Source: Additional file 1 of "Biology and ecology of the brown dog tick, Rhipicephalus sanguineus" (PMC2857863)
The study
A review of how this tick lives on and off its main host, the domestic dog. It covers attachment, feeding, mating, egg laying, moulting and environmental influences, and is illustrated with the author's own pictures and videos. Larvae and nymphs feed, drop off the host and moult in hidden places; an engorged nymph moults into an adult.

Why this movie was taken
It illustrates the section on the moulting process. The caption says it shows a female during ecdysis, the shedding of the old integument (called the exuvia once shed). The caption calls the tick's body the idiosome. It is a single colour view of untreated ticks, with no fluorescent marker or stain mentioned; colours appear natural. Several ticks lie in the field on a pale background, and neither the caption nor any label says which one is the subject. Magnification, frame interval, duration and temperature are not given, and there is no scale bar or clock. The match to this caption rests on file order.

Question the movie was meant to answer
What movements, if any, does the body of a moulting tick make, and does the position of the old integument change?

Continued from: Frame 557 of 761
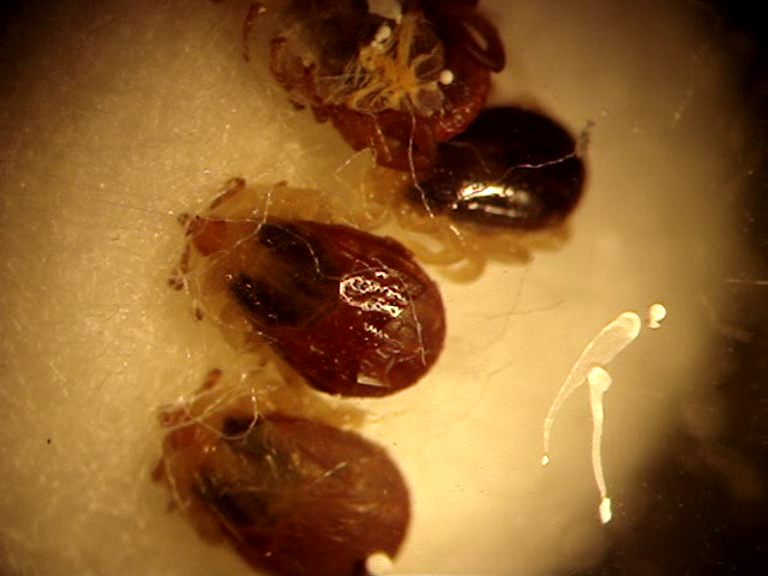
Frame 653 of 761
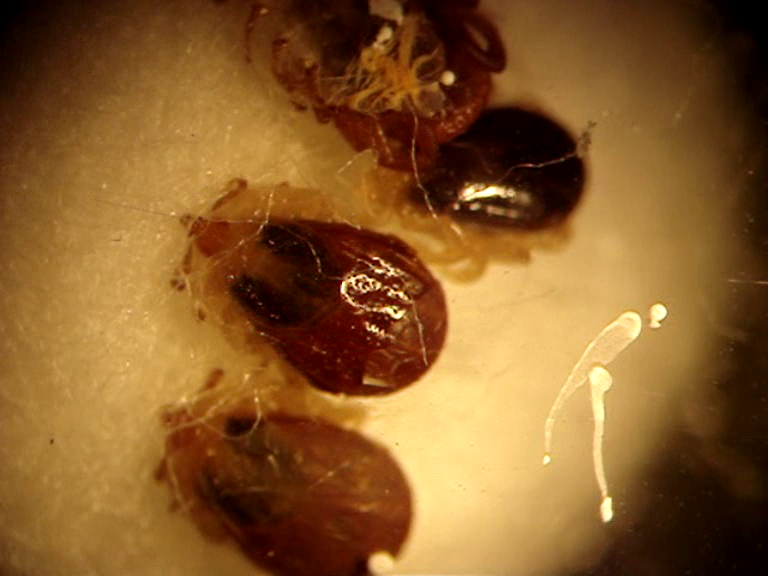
The central tick's rear shows its clearest slip so far. After the third stroke the creases give back a little ground, then move tailward by about 1.2% of body length, fold lines and bright facet together. At the same time the flank facing the dark neighbour swells by about 1.4%, the hind corner draws in, and the flank facing the lowest tick bulges briefly in between, repeating the earlier order. The substrate blurs over this interval, which softens the margins, but blur cannot carry sharp creases past a fixed outline.

The brown casings do not move, so the animal's front remains anchored while the rear layer creeps. Either the loosened nymphal cuticle is being worked off the rear, or a creased layer beneath a stationary shell is sliding; I cannot tell which. No leg emerges. The lowest tick's rear margin is almost still and the dark neighbour's legs stay pale and curled.

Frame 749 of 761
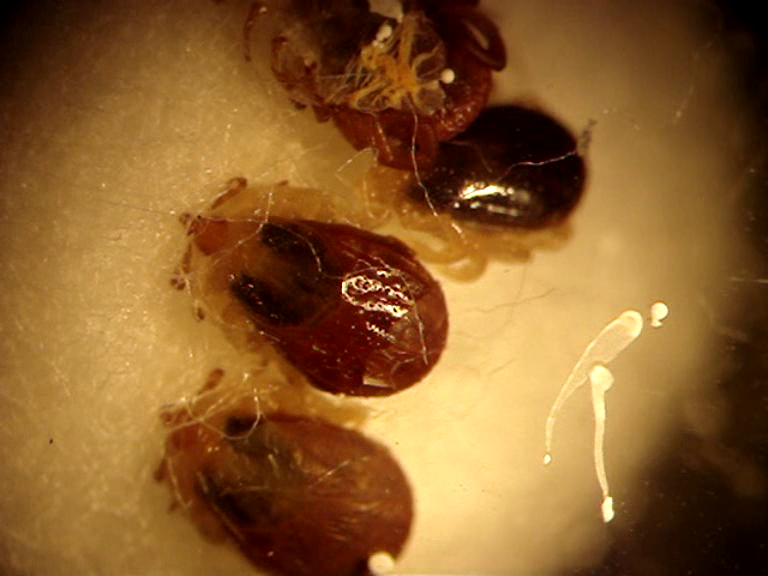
The central tick finishes one slip, draws in, and makes a fourth body stroke before the end of the interval. Its creases move a further 0.3 to 0.8% of body length tailward and stop, and the flank facing the dark neighbour draws in by about 1.2%. Then the glare switches abruptly again, the second cluster shrinks, and the hind corner pushes out by about three quarters of a percent. Refocusing sharpens the scene gradually, but it cannot cause a sudden switch on one animal. The creases have started to give back a little ground, as they do after each stroke.

The lowest tick's rear margin swells and draws in again on its own timing. The uppermost tick's leg-like part keeps its shape.

So the movie so far shows repeated strokes and stepwise tailward slipping of a creased rear layer, while the brown casings stay fixed and no leg is freed. The pushes may be loosening the old shell ahead of emergence.

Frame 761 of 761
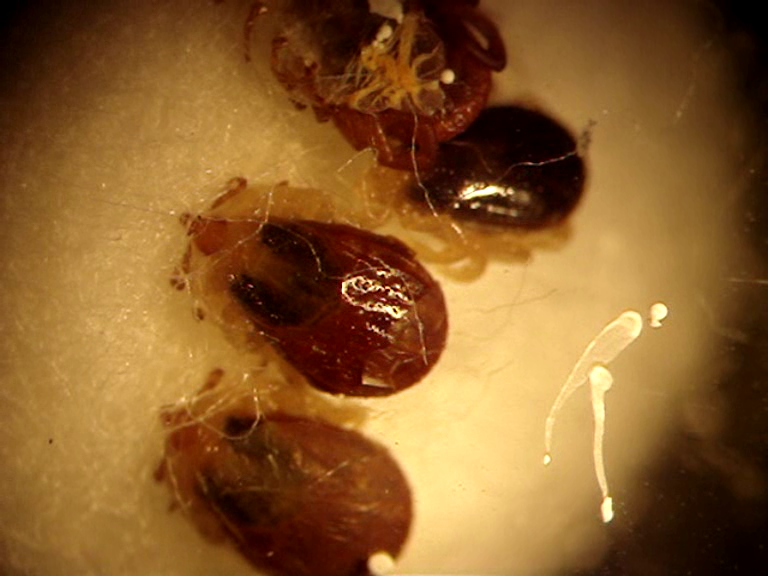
The central tick ends the movie just after its fourth stroke, still inside its old cuticle. Its hind corner stays pushed out, and the creases slip slightly headward, the small backward step that follows each stroke. The brown casings keep their place, the dark neighbour's pale legs stay curled, and neither probable pharate adult frees a leg.

Across the movie the rear creases of the central tick have moved 3 to 5% of body length toward the tail in steps, and its gut patches nearly 1%, against casings that hardly moved. The body therefore does make rhythmic movements, and a surface layer at the rear does change position. Pulses of haemolymph pressure come before the split in moulting isopods (PMC6288263), so a hydrostatic working-loose of the shell is a reasonable guess, but these frames measure no pressure. With no known duration, the rate in real time remains open.

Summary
A moulting tick separates its old cuticle, builds a new one beneath it, then must split and leave the shell. The central and lowest ticks are probably adults still enclosed in nymphal cuticle: small brown leg casings flank the front, pale tissue resembling folded adult legs lies alongside, and dark gut lobes show through. The dark neighbour has pale, curled legs, suggesting recent or imminent emergence. The uppermost tick lies against what is probably a shed shell.

The central tick makes four small body strokes, near frames 49, 275, 545 and 733. In each, the glare on its rear switches abruptly and the hind corner pushes out; the flanks then swell in turn. During recovery its rear creases slip tailward, hold, and slip again after the next stroke, reaching 3 to 5% of body length by the end. The brown casings stay fixed, and no leg is freed. The lowest tick and the dark neighbour also change outline slowly, out of step with it. Real time is unknown.

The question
The movie largely answers this. Once the field's drift, slight rotation and small changes in magnification are discounted, the central tick's body sways or bulges cyclically, with margins moving by about 1 to 1.5% of body length. Frames 71, 285, 557 and 749 lie at or just after strokes; 171, 361 and 653 show the opposite phase. Excreta and the uppermost tick's empty shell stay still meanwhile. The old-looking creased layer at the rear does change position, in steps after each stroke (71 to 189, 305 to 400, 585 to 720).

Three limits remain. The exuvia's edge cannot be placed, so the creases may belong to the nymphal cuticle or to a layer beneath it. Opposite margins move in opposite directions, which fits a roll of the adult as well as shunted haemolymph. The captioned female is not identified, though the central tick moves most distinctly. Emergence itself is not shown.

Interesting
The creases slip during recovery and go slightly backward after each push. The stroke may unstick the layer and the refill may carry it, like a ratchet. I have moderate confidence in the pattern and little in the mechanism. Marking the shell with ink dots and filming at a known rate would show which layer moves; a pressure probe would test the haemolymph idea. Pulses of haemolymph pressure precede the split in moulting isopods (PMC6288263).

The ticks move out of step. Each may have its own ecdysis rhythm, or be at a different stage. Longer films of isolated ticks would separate these.

The dark neighbour's legs stay pale beside a dark body. Its legs may tan later than its body, or blood in the gut may darken a still-pale body wall. Sections of leg and body cuticle would tell.

Yellow branching material and fine pale threads lie in the translucent shell against the uppermost tick. The threads could be shed tracheal linings; the yellow material could be that or dried excretory residue. Microscopy for spiral tracheal thickenings and a chemical test for guanine would help.

